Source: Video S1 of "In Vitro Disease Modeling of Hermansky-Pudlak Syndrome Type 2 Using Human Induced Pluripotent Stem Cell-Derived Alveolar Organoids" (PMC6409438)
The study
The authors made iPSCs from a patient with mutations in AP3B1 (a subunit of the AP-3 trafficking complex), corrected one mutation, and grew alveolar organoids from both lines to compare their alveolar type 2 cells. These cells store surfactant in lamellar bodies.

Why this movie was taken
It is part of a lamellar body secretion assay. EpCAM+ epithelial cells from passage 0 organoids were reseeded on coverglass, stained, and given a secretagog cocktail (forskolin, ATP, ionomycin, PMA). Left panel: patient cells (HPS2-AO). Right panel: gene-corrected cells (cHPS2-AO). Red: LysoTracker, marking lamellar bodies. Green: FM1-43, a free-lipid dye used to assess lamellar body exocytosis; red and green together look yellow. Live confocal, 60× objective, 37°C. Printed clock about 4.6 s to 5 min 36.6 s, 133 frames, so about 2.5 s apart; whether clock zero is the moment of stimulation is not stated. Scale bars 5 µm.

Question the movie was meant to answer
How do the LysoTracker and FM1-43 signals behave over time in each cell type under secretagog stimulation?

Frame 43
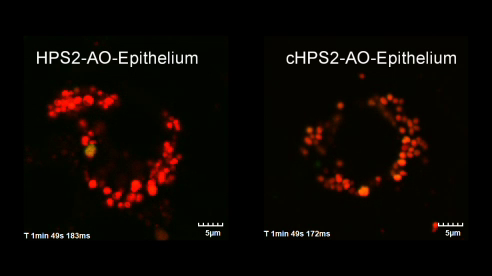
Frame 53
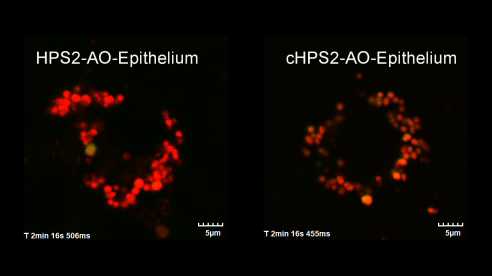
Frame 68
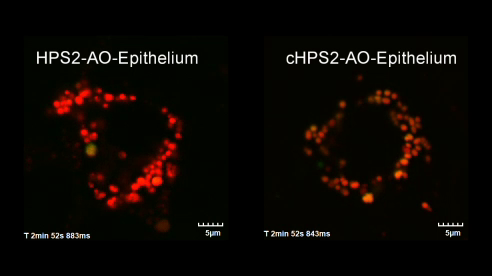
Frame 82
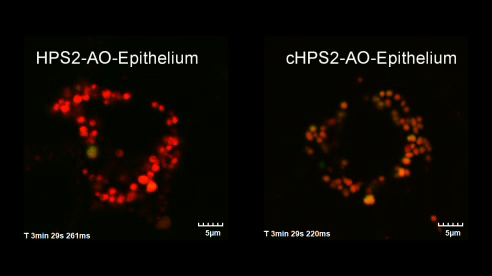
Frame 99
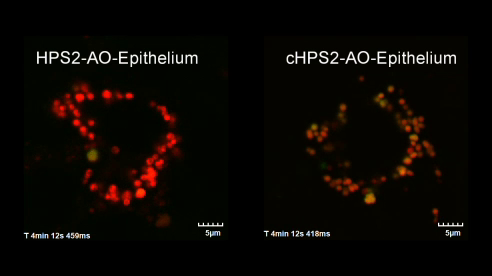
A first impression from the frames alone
FM1-43-channel signal rises only after LysoTracker has already fallen; slow dye entry and conversion of LysoTracker itself need separating. Seen: the corrected cell's bodies lose LysoTracker from the start and drift together toward a mixed signal, with no single body flaring. The notes measured level FM1-43 until about 110 s, then a gradual rise. Established: red LysoTracker has been reported to photoconvert to a shorter-wavelength emitter, and two spectrally overlapping dyes in one compartment can exchange energy, so losing the acceptor can brighten the donor. Inference: part of the apparent FM1-43 gain could come from LysoTracker photochemistry or FM1-43 dequenching rather than fusion pores. The patient cell lost about 40% of its LysoTracker with little gain, which argues against simple conversion, unless illumination, dye load or initial FM1-43 differed. If the gain is real dye entry, a shared slow gain before any full fusion would be unusual.

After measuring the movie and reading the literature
Acid dye fades well before secretion dye rises
In the one stimulated, gene-corrected lung cell filmed, the surfactant stores lost about a third of their red acid-dependent dye in 100 seconds while the green secretion dye, summed over the cell, hardly changed and then rose slowly; the cause was not tested.

What cannot be shown comes first. The tests that would name the cause (single-dye cells at the same laser dose, a DMSO movie, a pH readout, emission spectra) are absent. There is one cell per genotype.

Lamellar bodies are acidic, lipid-filled surfactant stores. LysoTracker (LT) reports acidity and dye retention; FM1-43 brightens on reaching their lipid. The order of the two signals is real in the one corrected cell. Summed over the cell, LT is 0.64 at 100 s and 0.42 at the end; green is 1.02 and then 1.56, with a hinge at 99 s (95% 78-123 s). The early level is an average: from 5 to 115 s, 15 of 33 bodies gained green, 12 lost it and 6 stayed. Later the gain is shared, 23 of 25 bodies from 117 to 230 s; 14 of 19 long tracks steepened. Some regions and one large body rose early. If FM1-43 bleaches, the plateau becomes a slow rise, but the change of pace stays near 102-108 s.

The first reader's photochemical worry survives in part. Immediate proportional conversion and ordinary dequenching fit badly, the region losing most LT gained least green, and one patient body with both dyes lost 58% of its LT and 25% of its green. Yet dequenching with a threshold, and delayed two-step conversion, fit nearly as well as a hinge in time (SSE 0.103 and 0.112 against 0.064), and bodies losing LT later tended to brighten later (rho 0.50, p=0.07, 14 bodies). The reader's counter-argument fails: at the patient's 37% LT loss the corrected cell also had gained nothing.

I still favour extra FM1-43 reaching the bodies after LT fades (0.55). Secretagogues are known to lower acid-dye retention in rat lamellar bodies without exocytosis, and FM1-43 marks slow, sequential fusions. Only the offset within one human cell is left as new.

The paper plots end points, not this delay. Its augmentation measure divides FM1-43 change by LT change; if fold over fold, LT loss alone lifts it to ~1.6 here before green moves, close to the DMSO bars. Corrected cells with secretagogue are not significantly above their DMSO control in that measure (Fig. 4C). The phosphatidylcholine assay and 60-minute stacks (Fig. 4D-E) support secretion separately. Reporting the two dyes separately with single-dye and DMSO cells would settle the cause.

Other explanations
1. FM1-43 dequenching as LT is lost (0.20). For: threshold curve SSE 0.103; hinge-LT timing trend rho 0.50, p=0.07. Against: simple form fails; the one patient dual-dye body dimmed in both dyes; left/right regions run the other way. The patient cell stops at LT 0.63, the fitted threshold (0.645), so it cannot decide.
2. Photoconversion of LT to a green form (0.12). For: a paper of that name exists (Freundt 2007, seen only as a citation in PMC11543600); the dye is LysoTracker Red DND-99; two-step model SSE 0.112, though its fitted rate is so slow that only ~2% would convert and its yield is very large. Against: proportional form fails; same patient body.
3. FM1-43 bleaching hiding earlier entry (0.25 as a contributor, compatible with the main account): makes early green a slow rise, not a plateau.
4. Focus, motion or coding as main cause (0.08). Against: channels move oppositely and mask choice does not matter. For: within-cell green and LT ratios correlate positively (rho 0.48-0.87), as focus would give.
5. Ordinary full fusion of single bodies (0.05). Against: no abrupt rise; fusion out of plane not excluded.

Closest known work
Nearest: PMC2821907 (opened, passages). ATP plus PMA gradually lowers quinacrine in rat lamellar bodies (~50% at 60 min), attributed to pH loss, not exocytosis. Same: acid-dye loss beyond secretion. Differs: fixed end points over an hour, no FM1-43 in the same bodies. Left as new: only the order and ~100 s offset of the two dyes in one human iPSC-derived cell.
PMC2882333 (opened, passages): FM1-43 marks single sequential fusions up to 20 min; slow pores. Differs: discrete bright events.
PMC3897396 (opened, passages): LysoTracker Red leaves rapidly after fusion; FM1-43 marks fusion. Here LT falls before green.
PMC11543600 (opened, passages): photoblueing biases confocal data; cites Freundt 2007, which I could not open (searches 10, 14, 25).
PMC8570015 (opened; no FM1-43 or LysoTracker match).

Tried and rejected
G minus B as crosstalk-free green: rejected, biased in the codec simulation; it would have shown the patient's small green rising ~1.6-fold and the corrected cell's ~2.1-fold with earlier onset, so it disagrees with raw green. Patient tracks in a check followed the timestamp; redone in a check, still only 2-8 bodies per window, none over the whole movie. A scale-bar follow in a check was discarded. Per-body LT-green ratio correlations are confounded by focus. The free-power dequenching fit (SSE 1.08) ran to its bound. My earlier claim that photochemistry is poorly compatible was narrowed after the two-step and threshold fits came out close to the hinge.

